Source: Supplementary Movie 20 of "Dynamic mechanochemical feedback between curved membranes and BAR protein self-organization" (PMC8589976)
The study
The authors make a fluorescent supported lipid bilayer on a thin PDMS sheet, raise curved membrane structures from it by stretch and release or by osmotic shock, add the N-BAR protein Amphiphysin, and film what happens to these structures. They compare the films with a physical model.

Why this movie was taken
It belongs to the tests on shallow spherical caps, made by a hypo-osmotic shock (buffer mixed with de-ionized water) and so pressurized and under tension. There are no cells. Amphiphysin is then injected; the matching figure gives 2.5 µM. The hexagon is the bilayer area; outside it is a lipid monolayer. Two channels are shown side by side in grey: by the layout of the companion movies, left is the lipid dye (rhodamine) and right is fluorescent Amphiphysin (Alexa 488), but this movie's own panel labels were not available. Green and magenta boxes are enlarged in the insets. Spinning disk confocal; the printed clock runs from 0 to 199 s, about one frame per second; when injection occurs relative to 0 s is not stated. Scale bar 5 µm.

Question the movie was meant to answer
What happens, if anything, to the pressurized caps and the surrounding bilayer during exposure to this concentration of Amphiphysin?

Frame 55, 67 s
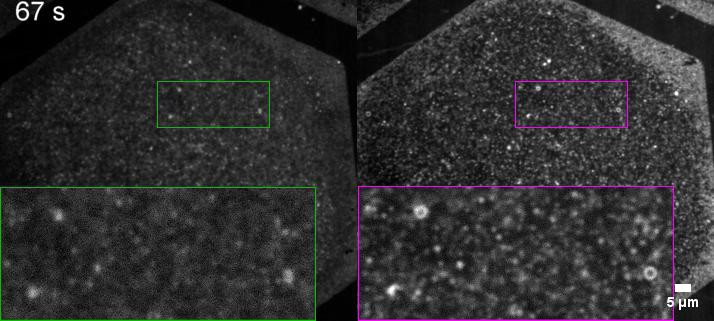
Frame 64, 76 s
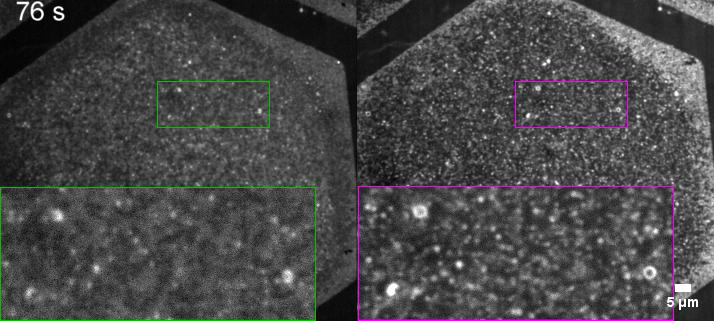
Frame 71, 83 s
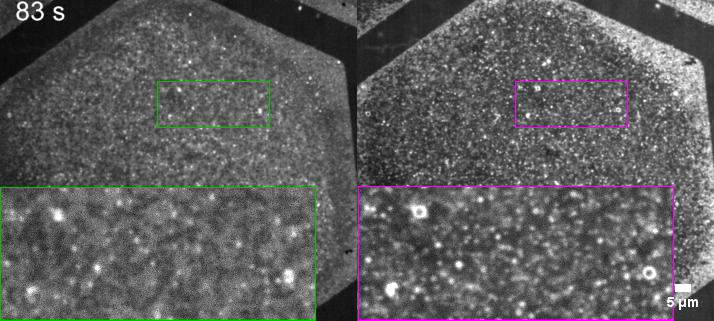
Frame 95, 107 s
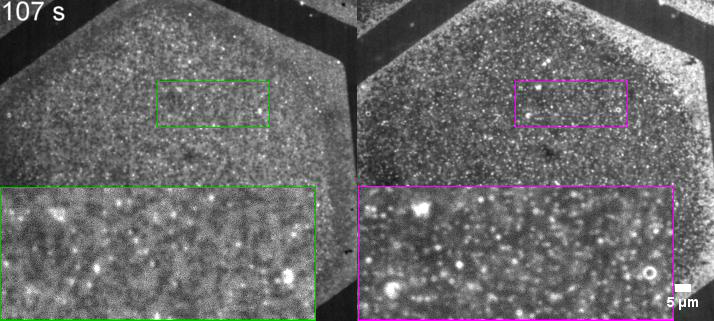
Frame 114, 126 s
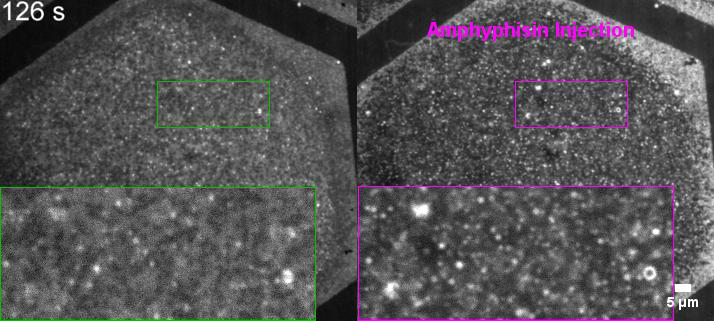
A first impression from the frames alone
Pressurized caps collapse one by one, each within about a second, after different delays. Seen: four Amphiphysin rings of similar size become filled bright bodies at about 67, 97, 116 and 129 s. Each switch takes about one frame, and no body reverts to a ring by 199 s. The injected protein reached all caps at about the same time (57-59 s), so the delays of roughly 10 to 70 s are much longer than the events. Inference: this looks like crossing a barrier, such as nucleation of an ordered or crowded protein patch on a taut dome or rupture and leakage of the trapped water, and less like a smooth response to coverage. Smooth bending by gradual binding would not predict such steps. The sample is only four caps and there is no buffer-only control.

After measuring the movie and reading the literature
Pressurized membrane domes collapse one at a time
In one movie, four of four tracked membrane domes exposed to a membrane-bending protein each collapsed between one frame and the next, at four different times; the paper already reports that such domes tear, but in what could be read it gives no timing, and the cause of the scatter is untested.

The cause is untested: there is no leakage dye, no buffer-only cap control and no faster imaging, and four caps under two doses cannot test waiting times.

A hypo-osmotic cap is a small dome of bilayer holding trapped water under tension. When Amphiphysin is added, does it respond gradually or fail?

What is seen: in one movie, 4 of 4 tracked rings are replaced by a filled, uneven bright body between consecutive frames, at 67, 97, 116 and 129 s. Scored from 'before' to 'after', the single-frame steps are 0.85 to 1.21 against usual fluctuations of 0.12 to 0.22, and each is that cap's largest step in the movie. None reverts. The first cap is the weakest: it changes as focus returns, and its ring had been fading, as the others had. Lipid stays at the three caps measured outside that interval. Protein is mixed: -5% and -8% at two, +25% and +28% at two.

One premise fails. Protein was given twice, 3 then 5 uM. The last cap collapses one to two seconds after the second brightness jump, so its 70 s wait is spurious. Simultaneous arrival at all caps could not be measured. Two of four events lie in or just after disturbed intervals; two do not.

At lower dose, in Movie 19, 2 of 2 clear inset rings persist. This agrees with dose dependence, but it is another specimen.

Tearing is the best explanation (inferred): a pore opens, water escapes and the dome falls into a remnant. The authors say so, and Fig. 3f shows two rings matching C1 and C2 before and after, with no times. The reporting summary gave no match on replicates; the Supplementary Information PDF could not be read. What is left as new is narrow: these four caps go one by one, each within a frame.

The barrier idea is ordinary physics: vesicles at one tension rupture at different times with exponential survival, and charged vesicles collapse after poration. But scattered, abrupt collapse would equally follow if caps differ in tension or in local dose, and the paper names bulk diffusion as its slow step. Sudden rupture does not argue against gradual binding. A protein patch on an intact dome is disfavoured by two caps with no protein rise, and not excluded by the two that gained. Spontaneous osmotic lysis cannot be ruled out without buffer-only caps.

In sum: a real, apparently unremarked detail of a reported event, in four caps, and a new case of known rupture behaviour.

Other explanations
1. Deterministic tearing at differing thresholds or local doses. For: dose still changing, C3 follows dose two, bulk diffusion is the paper's slow step, protein ring/background before collapse differs (2.89, 2.48, 2.01, 1.76; a check, affected by focus). Against: nothing decisive. About 45% as the main cause of the scatter; not separable from chance rupture with n=4.

2. Pipetting, flow or refocusing as trigger. For: 2 of 4 events (C1, C3). Against: 2 of 4 (C2, C4) in quiet intervals; such windows are about 17% of post-dose frames, so two or more by chance is about 0.14. About 15% as sole cause; plausible for C1 and C3.

3. Ordered or crowded protein patch on an intact dome. For: bright lopsided remnant; summed protein +25% at C4 and +28% at C1 (the latter during refocusing); C4 becomes slightly uneven beforehand. Against: no protein rise at C2 or C3; ring shape lost. About 10%; disfavoured, not excluded.

4. Spontaneous osmotic lysis unrelated to protein. For: caps are known to lyse under osmotic or stretch perturbation; no buffer-only caps. Against: 58 s of stability, Movie 19. About 12%.

5. Focus or display artefact. For: C1's timing. Against: the other rings persist in the same frames; changes are permanent. Under 3% for C2, C3, C4; about 5% for C1's exact timing.

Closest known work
Nearest: PMC8589976 (source, opened). Same caps, same collapse, same cause proposed. Left as new: only that the four collapses are asynchronous and each occurs within a frame.

PMC9040846 (opened): review of GUV rupture at constant tension. Same: like vesicles rupture abruptly at different times, exponential survival, pore-barrier theory. Differs: field or pipette tension, no protein, no supported caps.

PMC8188222 (opened): charged GUVs collapse into tubules after field or detergent poration. Differs: external trigger, much larger vesicles.

PMC11799418 (opened): endophilin B1 permeabilizes anionic liposomes dose-dependently. Differs: bulk assay, no single events.

PMC3465558 (search abstract only): amphipathic helices vesiculate, BAR scaffolds restrain fission.

Staykova and Stone 2013 (not opened, cited): shallow caps lyse under osmotic or stretch perturbation.

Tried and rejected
- Blind step search over the protein panel: recovered C4, but more than 20 other sites scored as high or higher, mostly drifting dots and refocusing. No claim is made about caps other than the four.
- Fixed-centre ring index: ranked focus steps at frames 48-53 above or beside the real ones for C1 and C2.
- Fixed-centre dip and unevenness over frames 44-58: dominated by focus for all four caps; C1's unevenness does rise at frame 55 (0.12 to 0.41) while the others stay at 0.13-0.19.
- Central dip after collapse: misled by off-centre fitting for C1, C2 and C3.
- Dark strip between hexagons as a gauge of free protein: followed overall brightness, so protein arrival at each cap could not be timed; the first reader's claim of simultaneous arrival is untested.
- Automatic ring finding in Movie 19: returned mostly labels and box corners; only inset rings were scored.
- C1 lipid loss: withdrawn, since all caps dim in that window.
- Exponential waiting times: not testable with n=4 and two doses.

